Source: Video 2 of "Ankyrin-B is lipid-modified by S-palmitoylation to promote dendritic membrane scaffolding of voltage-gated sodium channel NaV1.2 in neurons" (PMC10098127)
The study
The authors ask whether ankyrin-B is modified by S-palmitoylation, and whether this matters for its location and jobs in mouse neurons, including axonal cargo transport.

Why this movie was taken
It is the ankyrin-B knock-out condition of the transport assay, to compare with neurons without Cre and with rescued neurons. Cultured hippocampal neurons from Ank2 flox/flox mice (DIV4) were transfected with Syt1-tdTomato, which marks synaptic vesicles (red), plus Cre-2A-BFP to delete ankyrin-B; BFP is not shown. Live fast Airyscan imaging, mid-axon, avoiding the initial segment. Top: Syt1-tdTomato. Bottom: the same field in greyscale with KymoToolBox tracking dots (red retrograde, green anterograde, blue stationary). 150 frames, 5 frames/s (0.2 s apart), clock 0.0 to 29.8 s. Scale not given.

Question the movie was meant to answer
How do Syt1-tdTomato particles behave along the axon in a Cre-transfected neuron: do they move, in which direction, how fast and how far?

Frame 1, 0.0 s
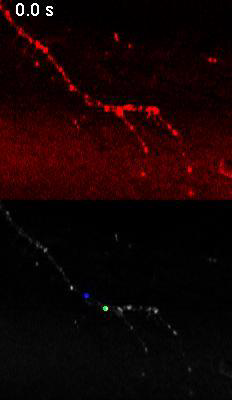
This stretch of hippocampal axon carries synaptic vesicle proteins along its microtubules, and Syt1-tdTomato marks the membranes that hold one of them, the calcium sensor synaptotagmin-1. In axons generally, kinesins, chiefly KIF1A for these precursors, move such cargo outward (PMC10365837), while dynein with its partner dynactin brings it back. Earlier work showed that ankyrin-B couples dynactin to organelles bearing the lipid PI3P, and that losing its 220 kDa form impairs axonal organelle transport (PMC5089861, PMC8610419). Here Cre should have removed ankyrin-B, although neither the Cre reporter nor the protein is shown, so the movie will test how well cargo still travels.

At the start, Syt1 carriers are strung along the axon as discrete puncta over a fainter continuous signal. They crowd most heavily around a fork and along one of its branches, while the other branch holds only a few. The crowded spots could be paused carriers, vesicle clusters at forming presynaptic sites, or several carriers too close to resolve; one frame cannot tell stalled cargo from moving cargo. The authors' tracking marks two neighbouring particles just before the fork, one stationary and one anterograde. Nothing in this frame shows on which side of the fork the soma lies, so which way the anterograde carrier should head is still open.

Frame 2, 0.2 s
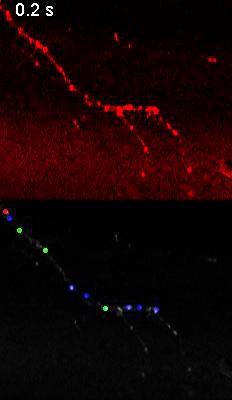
The Syt1 carriers barely shift in this 0.2 s: the puncta along the axon shaft, at the fork and in both branches keep essentially the same places. That does not yet show a transport defect. In other hippocampal axons, moving vesicle precursors average about 2 µm/s outward (PMC7478246), so even a running carrier would advance only a few tenths of a micrometre between frames.

The authors' tracking now covers ten particles: six stationary, three anterograde and one retrograde. The puncta under the new marks were mostly visible already, so they are newly tracked rather than newly arrived. Three stationary marks lie in the crowded branch beyond the fork, favouring paused or clustered cargo there over passing traffic. The anterograde carrier before the fork has not visibly moved, so its label probably reflects its later path. Without visible movement, the labels alone do not show that either motor direction is operating in this axon despite the presumed ankyrin-B loss.

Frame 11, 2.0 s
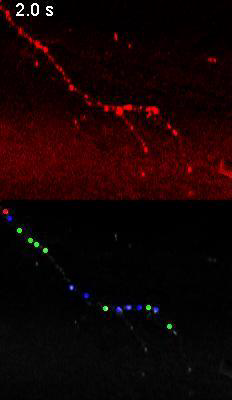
Over these 1.8 s the tracked Syt1 carriers stay put, and the stillness now means more: a carrier running steadily at 1 µm/s would have covered nearly 2 µm, yet every marked particle holds its place along the shaft, at the fork and in the crowded branch. Their motors are probably inactive, detached or opposed by one another, or the vesicles are tethered at forming presynaptic sites. Pauses are also common in normal axons, so this cannot yet be attributed to ankyrin-B loss.

Tracking now covers fifteen particles: seven stationary, seven anterograde and one retrograde. The five additions fall mostly on existing puncta, again not arrivals. Because none of the direction-labelled carriers moves, those labels probably summarise later or small net displacements. Faint signal between bright puncta fluctuates, but no carrier can be followed through it.

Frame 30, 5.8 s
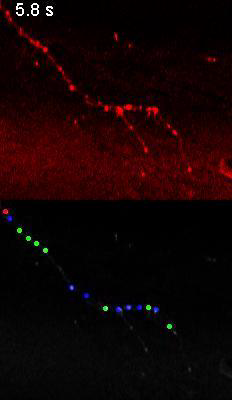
The Syt1 carriers remain essentially parked for another 3.8 s, time enough for a carrier running at 1 µm/s to cover almost 4 µm. All fifteen tracked particles persist with the same labels, and the large puncta at the fork and in the crowded branch hold their places, which strengthens the case for tethering or sustained pausing there over brief rests.

The only hint of motion is in the shaft well before the fork, where two neighbouring anterograde-labelled particles shift slightly, by less than a punctum's width, away from the fork. If that label is right, outward lies away from the fork and the soma lies on the fork side. The shift could come from opposing motors tugging on one carrier, from loosely held membrane jiggling, or from localisation error in this crowded stretch. It is not a processive run. Fainter puncta between the bright ones waver without a traceable path, so a dim moving carrier could be missed. Without control neurons, this stillness cannot be assigned to ankyrin-B loss.

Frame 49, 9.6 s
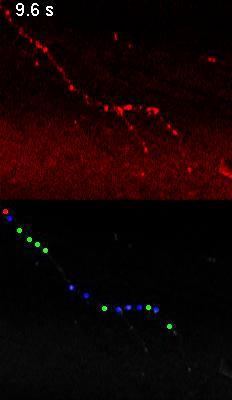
Most Syt1 carriers are still parked, but in the crowded shaft before the fork, two neighbouring carriers now shuttle back and forth. One steps toward the fork between about 7.6 and 8.4 s, then slips slightly back. Its neighbour retreats a little and then recovers. Both end slightly nearer the fork, offsetting the earlier drift the other way, and each excursion is smaller than a punctum's width. Local rearrangement of the Syt1 signal there suggests that at least some of this is real movement. Brief engagement of opposing kinesin and dynein could cause it, as could a carrier jostling on a tether; localisation error among overlapping puncta remains possible.

Each of the two marks switches from anterograde to retrograde while it moves toward the fork and then back, so for these two the label follows parts of a path, and it again places the soma on the fork side. The puncta at the fork and in the crowded branch hold their places, now for nearly 10 s, favouring stable pausing or tethering. No long run has appeared.

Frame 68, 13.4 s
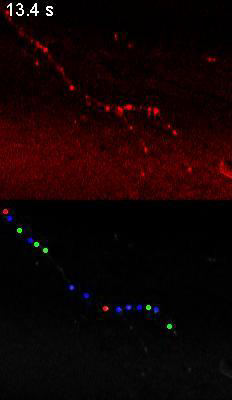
Most Syt1 carriers remain parked for another 3.8 s, but the carrier just before the fork makes a small late move. Having held its place until about 12.2 s, it edges toward the fork by about a quarter of its own width by 13.4 s, and the punctum itself shifts with its mark. Upstream in the crowded shaft, one of the two shuttling carriers creeps the same way from about 10.8 s and is then scored stationary. Brief motor engagement that fails to become a run could explain both, as could slack in a tether.

Both moves toward the fork are scored retrograde, like the earlier steps in that direction, so the authors' tracking implies that the soma lies on the fork side, although these steps are tiny. The large cluster where the crowded branch turns wavers without net displacement, which fits continued pausing or anchoring. Whether ankyrin-B loss causes this immobility still requires the control neurons.

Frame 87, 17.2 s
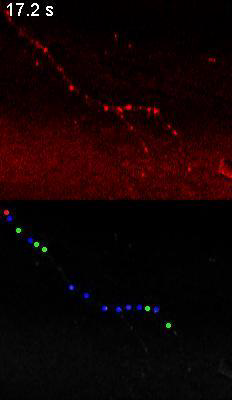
Syt1 carriers still make no run, and the one just before the fork gives up its last small step: from about 14.6 s it slips back away from the fork by about a quarter of its width, is briefly scored anterograde, then parks. Such a reversal suggests opposing motors or elastic recoil on a tether rather than committed dynein transport.

Elsewhere the marks move but the carriers do not. At about 15 s, near the recording's midpoint, four anterograde marks in the shaft and the crowded branch jump slightly together, and a retrograde one at the far end of the shaft shifts toward the fork. The Syt1 puncta that can be followed beneath them hold their places. Jumps shared by separate carriers probably come from how nearly motionless tracks were drawn, not from motors, so these labels do not show transport.

At the fork, untracked Syt1 signal extends into the sparse branch from about 15.2 s, leaving a small punctum just beyond the cluster. Possibly a dim carrier separated from it, but a focus change could also reveal one already there.

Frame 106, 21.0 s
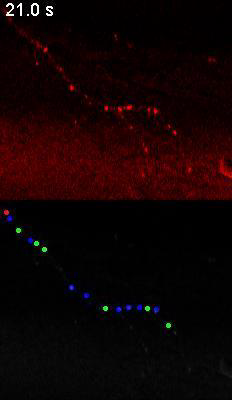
Syt1 carriers still make no sustained run, and even the one just before the fork is essentially parked. Its mark is scored retrograde by 19.2 s, steps toward the fork and is scored anterograde by 21.0 s, but the punctum itself barely moves, staying within localisation error until it begins to edge away from the fork at the very end. These labels therefore do not establish motor-driven transport in either direction. Upstream, the mark on one shuttling carrier also shifts slightly away from the fork, without a matching movement of the Syt1 signal beneath it, and most others remain parked.

The small punctum entering the sparse branch fades without a traceable outward path, which weakens my suggestion that a carrier separated there. Signal between the fork and the crowded branch's turn also dims while its stationary mark persists. Focus or noise could explain both, as could dim membrane moving unseen. After 21 s, prolonged pausing remains the dominant behaviour in this axon.

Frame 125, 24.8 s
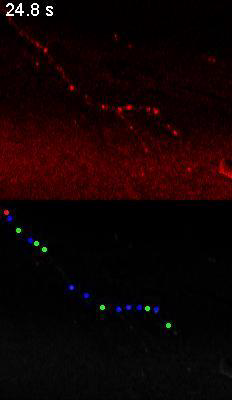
One Syt1 carrier, just before the fork, now creeps persistently in one direction while the other tracked carriers stay parked. It edges away from the fork through the whole interval without visibly reversing, ending roughly half to one punctum-width from its 21.0 s position and scored anterograde throughout. The punctum shifts with its mark, so this is less likely to be localisation error than the previous weak step. Its neighbours hold still, which rules out drift of the whole field.

Kinesin pulling against dynein or a tether could produce such a slow creep, as could gradual relaxation of an elastic anchor. Without a scale the speed is uncertain, but covering so little in 3.8 s is far slower than typical fast vesicle transport. The punctum also dims and stretches late on, perhaps because membrane is spreading or separating, or through focus.

In the sparse branch, faint signal links puncta that stay in place, so there is no traceable traffic there.

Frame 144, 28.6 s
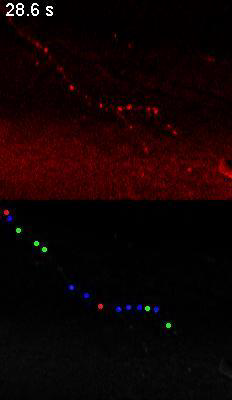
Syt1 carriers approach the end of the recording with no sustained run, and even the persistent creep just before the fork stalls. That carrier edges further away from the fork until about 26.8 s, by less than its own width, then holds; any return by 28.6 s is too small to separate from localisation error. Its mark turns retrograde at that stall, so the label alone does not show that dynein has taken over. Opposing motors reaching balance would fit, as would a tether pulled to its limit.

Farther up the shaft, one formerly stationary mark is rescored anterograde at about 25.6 s and is gone by 28.0 s. No carrier is seen leaving, so the track probably ended in the crowded, dim Syt1 signal.

The other tracked carriers hold their places. Over nearly 29 s, visible transport in this axon amounts to a few slow excursions, most of them soon reversed and the longest left where it stalled. That is compatible with poor motor-cargo coupling or with anchoring; only comparison with control and rescued neurons can link it to ankyrin-B loss.

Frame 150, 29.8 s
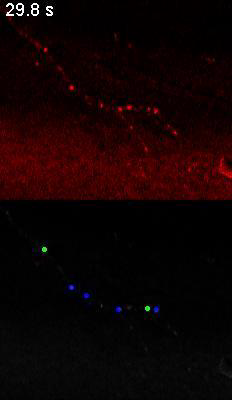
The Syt1 carriers finish the recording as they spent nearly all of it, parked. No tracked particle makes a visible step in these last 1.2 s, and the carrier just before the fork does not return from its slow creep, so its final retrograde label gains no support as a dynein-driven run.

The tracks fall from fourteen to six, but this is not cargo leaving. Syt1 puncta remain just before the fork and along the crowded branch after their marks vanish, so those tracks probably just end near the movie's close. In the upper shaft, dim, merging signal makes individual carriers harder to follow.

Over 29.8 s, then, the visible Syt1 particles mostly pause, with small, slow excursions in both directions and no long run. That fits poor motor engagement if ankyrin-B is lost, but also vesicles anchored at forming presynaptic sites, and dim fast carriers could be missed. One axon without its controls cannot decide between these.

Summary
Syt1 carriers travel along axonal microtubules on opposing motors: in axons generally, KIF1A carries them outward (PMC10365837) and dynein-dynactin brings them back, and earlier work shows that ankyrin-B couples dynactin to organelles (PMC5089861, PMC8610419). In this presumed ankyrin-B-depleted axon, most carriers stayed parked for the full 29.8 s, including those at the fork and along the crowded branch. Two shaft carriers shuttled by less than a punctum's width at about 7.6-9.6 s. The carrier just before the fork edged toward it around 12.2-13.4 s, slipped back from about 14.6 s, then crept away from 21.0 to about 26.8 s, covering about 1.4 of its own widths, before stalling. Neighbouring carriers held still, so this was not drift of the field. Weak motor engagement, opposing motors or elastic tethering could each explain such steps. Syt1 signal dimmed progressively, probably mainly through bleaching since the mid-shaft punctum did not broaden, and most tracks ended by 29.8 s while several of their puncta remained.

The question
The movie largely answers the question for this axon. The tracked Syt1 particles mostly do not move. A few make slow excursions in both directions, and no long run appears. Near-identical positions at 0.0, 5.8, 13.4, 24.8 and 29.8 s show the pausing; 13.4 against 26.8 s shows the largest displacement, under two punctum widths, just before the fork. Speed and distance in micrometres cannot be given without a scale. Direction rests on the authors' labels: where a punctum really moves, toward the fork is retrograde, but several carriers labelled anterograde throughout never visibly move, and their marks only jump together at about 15 s. A carrier a tenth as bright as the mid-shaft cluster should have left a line across the mid-shaft, and none does; dimmer ones, or ones in crowded stretches, could be missed. In the neuron without Cre (Movie 1), several carriers run in both directions over many times this distance on screen, and the ankyrin-B-rescued neuron (Movie 3) shows a few clear runs among many parked carriers. This fits a transport defect after ankyrin-B loss, but one axon per condition cannot establish it.

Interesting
1. The carrier before the fork reverses, creeps and stalls beside immobile neighbours, and it loses about half its brightness during the creep while faint signal trails behind. It could be in a motor tug-of-war or on an elastic tether, perhaps leaving membrane behind. I am confident that it moves, but not of the mechanism. Acute kinesin or dynein inhibition, or microtubule depolymerisation, with subpixel tracking would help separate these.

2. Syt1 puncta crowd one branch and are sparse in the other. The authors track the shaft and crowded branch but not the sparse one, and their labels put the soma on the fork side, so the crowded branch may be the parent axon and the sparse one a collateral that receives less cargo. The asymmetry is clear; the anatomy is a guess. Tracing each process to the soma and imaging microtubule polarity with EB3 would test it.

3. Fainter Syt1 signal between puncta loses about two thirds or more of its brightness while the compact punctum midway along the shaft loses about a quarter. Stable puncta may be vesicle clusters at forming presynaptic sites, and the fainter signal dim carriers or plasma-membrane Syt1. Confidence is low, because bright puncta start near display saturation, which hides part of their bleaching. Bassoon co-labelling and FRAP of puncta and intervening axon would test it.

